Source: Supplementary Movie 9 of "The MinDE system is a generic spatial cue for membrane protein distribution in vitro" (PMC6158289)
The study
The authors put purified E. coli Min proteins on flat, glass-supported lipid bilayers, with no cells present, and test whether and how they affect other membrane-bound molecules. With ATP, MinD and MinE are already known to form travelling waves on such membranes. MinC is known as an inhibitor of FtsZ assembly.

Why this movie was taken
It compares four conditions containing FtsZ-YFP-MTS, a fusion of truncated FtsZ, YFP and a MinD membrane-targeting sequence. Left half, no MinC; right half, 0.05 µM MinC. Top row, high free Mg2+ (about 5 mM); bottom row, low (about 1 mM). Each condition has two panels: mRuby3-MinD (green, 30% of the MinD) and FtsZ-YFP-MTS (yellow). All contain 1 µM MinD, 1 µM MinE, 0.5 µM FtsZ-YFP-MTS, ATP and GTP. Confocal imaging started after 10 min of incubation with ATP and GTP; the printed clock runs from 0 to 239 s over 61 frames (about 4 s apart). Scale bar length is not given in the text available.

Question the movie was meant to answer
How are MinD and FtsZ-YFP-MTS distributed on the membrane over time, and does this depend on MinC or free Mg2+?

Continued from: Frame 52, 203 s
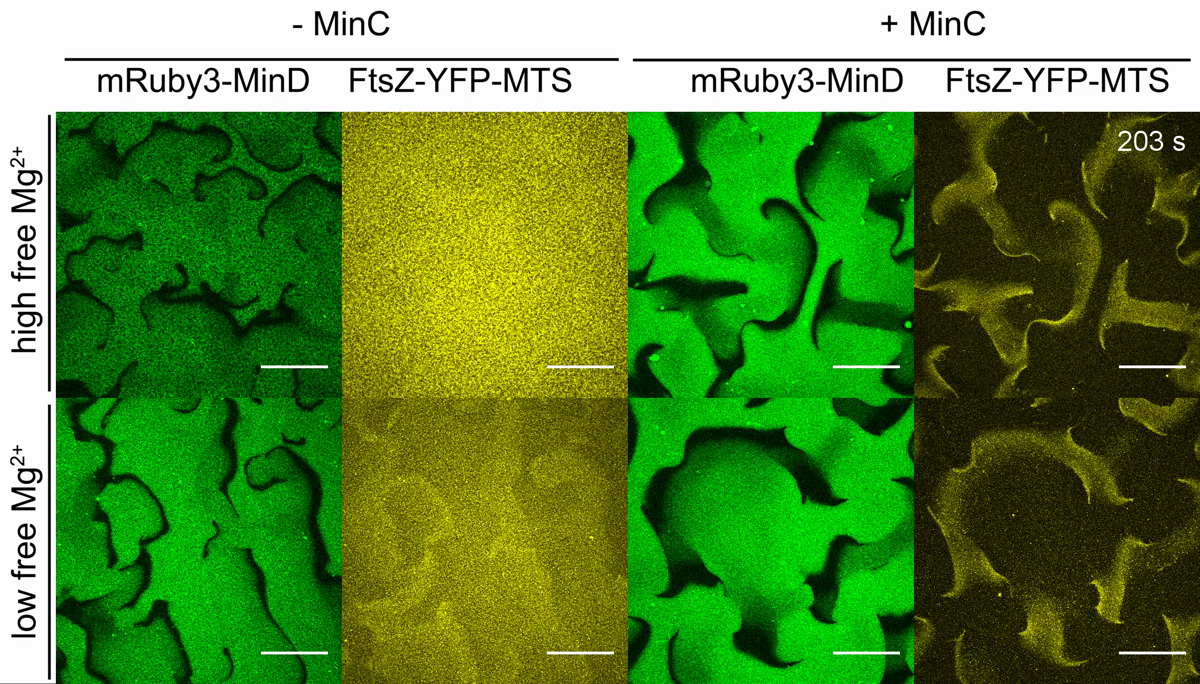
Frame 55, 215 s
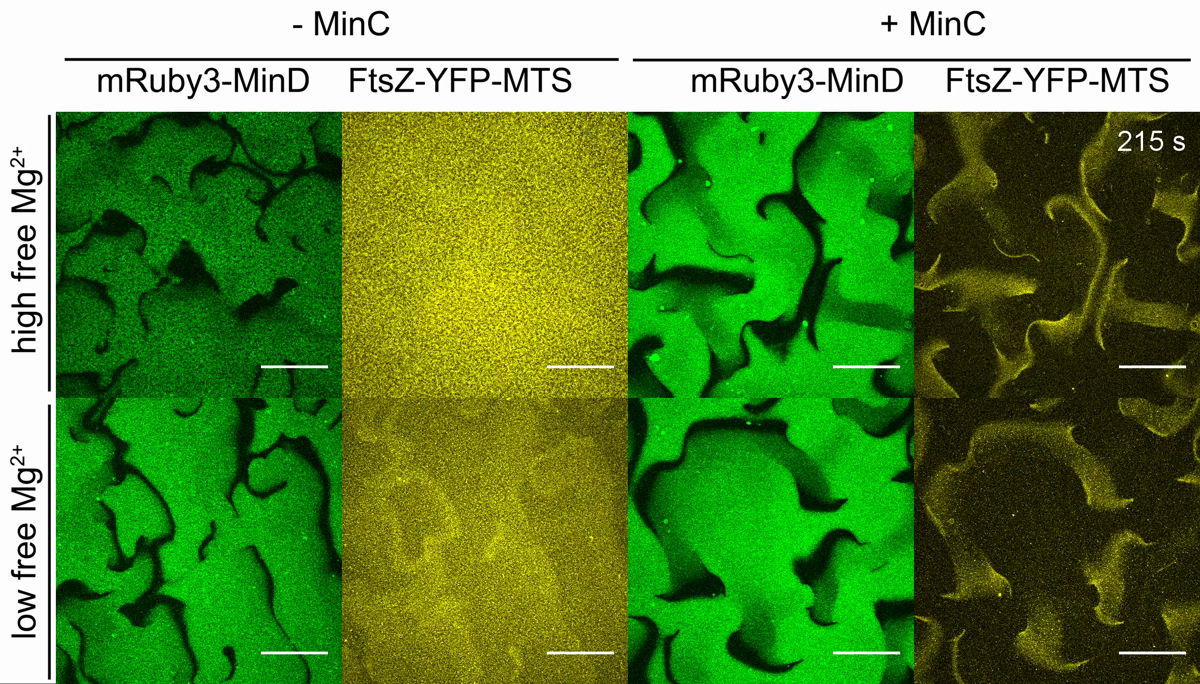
With MinC at high Mg2+, two facing Min waves annihilate between the S-shaped front and the neighbouring gap. MinE-driven release squeezes their MinD strip to a sliver by 211 s and removes most of it by 215 s, also linking the fronts to the vertical gap above. The FtsZ bands run side by side but a dark seam still divides them, the same delay in binding as at earlier collisions. In the side arm, MinD stays at intermediate density and FtsZ still spans it.

With MinC at low Mg2+, recovery dominates. The large wave's outer edge advances more slowly than before while MinD thickens along both arms, leaving the clearest membrane near the outer edge and arm tips. FtsZ still occupies the half-filled arms, again showing lagged removal.

Without MinC at low Mg2+, a faint FtsZ loop sharpens along the gaps around a MinD domain, among the clearest evidence yet for weak displacement by MinDE alone. At high Mg2+, fronts link into a branched gap and a hole widens, yet FtsZ shifts by only a few per cent.

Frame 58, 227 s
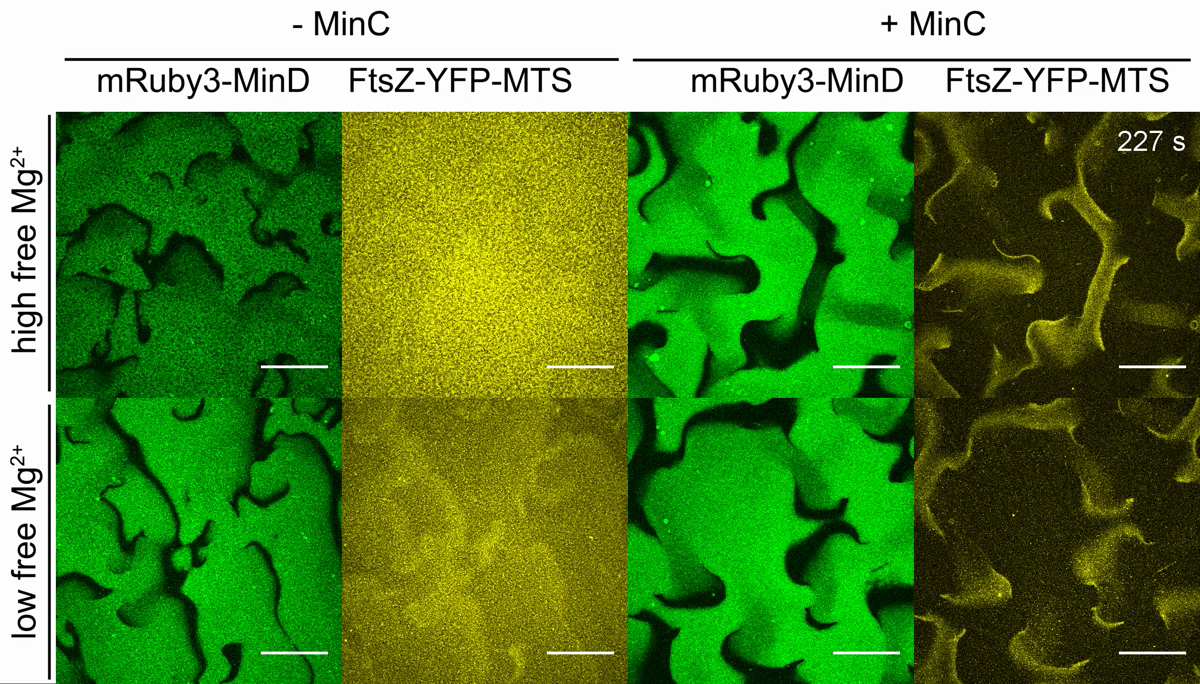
With MinC at high Mg2+, the collision between the S-shaped front and its neighbour passes from release into recovery. The dark seam between the two FtsZ bands narrows by 219 s and closes by about 223 s, leaving one broad band. By 227 s MinD has returned at low, nearly even density along the same channel, again pointing to binding from solution and to a MinD level FtsZ still tolerates. In the older side arm, MinD is thicker and FtsZ fades to a trace, so the two channels show early and late stages of the same lagged removal.

With MinC at low Mg2+, MinD thickens along both arms of the large wave and FtsZ retreats toward the tips. One tip advances until only a thin MinD strip separates it from the next gap, while FtsZ remains divided there.

Without MinC at low Mg2+, converging fronts isolate a small MinD islet, and the FtsZ loop blurs as the gaps move, supporting weak, reversible displacement. At high Mg2+, gaps reshape and FtsZ looks even, rising by only a few per cent behind them.

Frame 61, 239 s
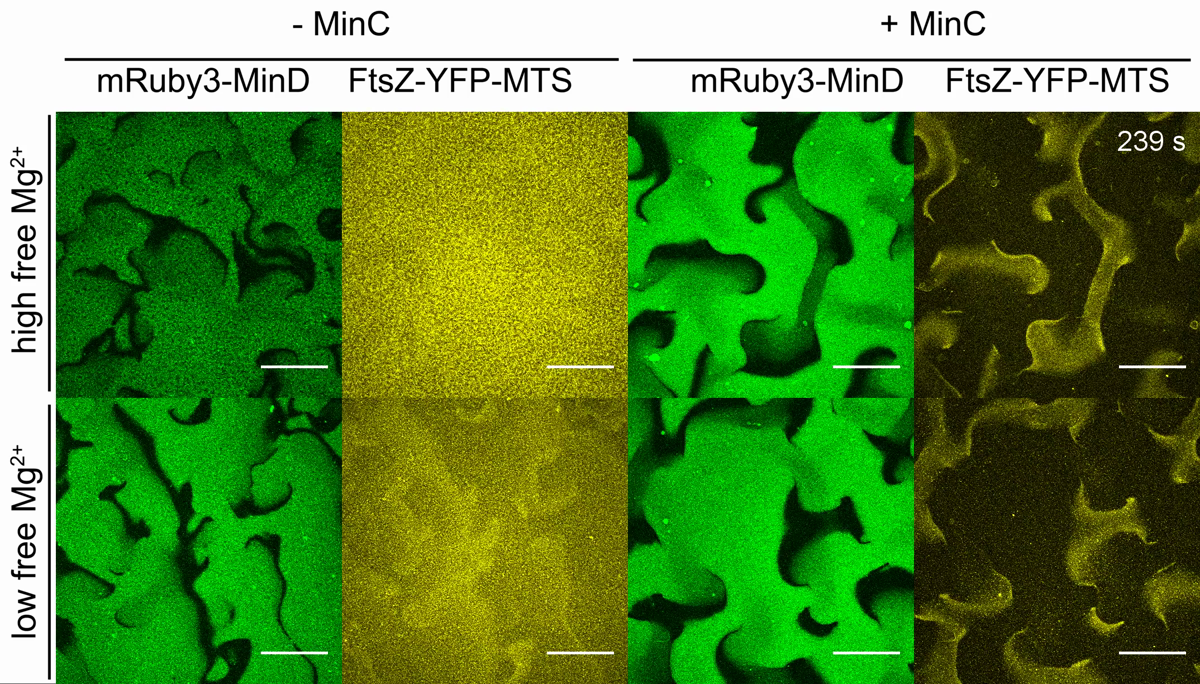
With MinC at low Mg2+, the Min waves complete one last collision. MinE-driven release removes the MinD strip separating the large wave's tip from the next gap by 231 s, then widens the junction. FtsZ closes over it by about 239 s, forming a branched domain, so binding again trails release by seconds. Along the older arm behind, MinD thickens and FtsZ fades.

With MinC at high Mg2+, MinD thickens slightly in the central channel and rebinds inside the pocket below, yet FtsZ still spans both, the lagged stage before removal. Above the channel, a large MinD-free area opens and FtsZ starts to enter it.

Without MinC at low Mg2+, fronts consume the trapped MinD islet by 235 s, while FtsZ keeps only shallow patches. At high Mg2+, a branched gap opens widely and FtsZ still looks even.

Overall, MinDE waves run in all four conditions, but strong, dynamic FtsZ exclusion needs MinC here at either Mg2+ level. MinDE alone displaces FtsZ weakly at both Mg2+ levels: it rises by about 18% across a release front at low Mg2+ and by only 6–7% at high Mg2+, where by eye it seems unaffected.

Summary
ATP-bound MinD binds the bilayer cooperatively and MinE stimulates its release, so MinD-free gaps open, travel and merge. FtsZ-YFP-MTS binds the same membrane through its own targeting helix. MinD waves ran in all four conditions from 0 to 239 s. With MinC, FtsZ entered cleared membrane within seconds, stayed through early MinD return, then faded. At high Mg2+, FtsZ closed over a central channel by about 107 s, left it by about 167 s, and filled it again at 223–239 s. At low Mg2+, a release zone opened at about 123 s, became a C-shaped wave by 167–179 s, and merged with neighbours by 203 s. FtsZ followed each step late, probably because it rebinds cleared membrane and is removed as MinC–MinD accumulates. On average it peaked about 16 s after release and was half lost 12–15 s later, with MinD back at about two thirds of its dense level. Without MinC, FtsZ shifted with the same waves but only slightly, and took 31–35 s to be half lost.

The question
The movie answers the MinC part clearly for these fields. With MinC, FtsZ forms dynamic bands in MinD-poor and recovering membrane at both Mg2+ levels (0, 59, 119, 179 and 239 s), rising about threefold across a release front. Without MinC, MinDE alone still displaces FtsZ weakly: by about 18% at low Mg2+, visible as shallow patches (59, 179 and 215 s), and by only 6–7% at high Mg2+, where FtsZ looks even by eye. Free Mg2+ therefore matters mainly without MinC. A higher-magnification movie of these conditions shows why: at high Mg2+ without MinC, FtsZ forms a persistent network of bundles, while at low Mg2+ its shorter filaments turn over. A later review of the original study likewise reports FtsZ rings reorganised by MinDE and static networks unaffected (PMC9262947), whereas a faint response is measurable here. FtsZ is also about threefold dimmer overall with MinC, which fits disassembly if the panels share a display scale. There is one field per condition, and disassembly and competition for membrane are not separated.

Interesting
First, Min patterns recur in place. With MinC, 0, 119 and 239 s look alike, as do 59 and 179 s, giving a cycle near 120 s; the release zone that opened at 123 s lies near the 0 s oval. Without MinC the cycle is nearer 100 s and repeats less faithfully. Waves may be locked to a local phase left by the previous cycle, or to fixed membrane features. Recurrence is fairly certain, its cause is not. Longer recordings, and bleaching or washing to reset the phase, would test this.

Second, FtsZ spans channels of intermediate MinD, then disappears. Eviction may need a threshold of MinC–MinD, or may simply be slow. The lag is clear, and MinC roughly halves the time to loss, but the cause is uncertain. Labelled MinC, a MinC titration, and MinC mutants unable to bind FtsZ would separate these.

Third, FtsZ forms bright rims against dense MinD, almost three times steeper along the slowest fronts than the fastest. Filaments may accumulate or be compacted there; the pattern is well supported, its cause is not. TIRF single-molecule imaging and GTPase-deficient FtsZ could test this.

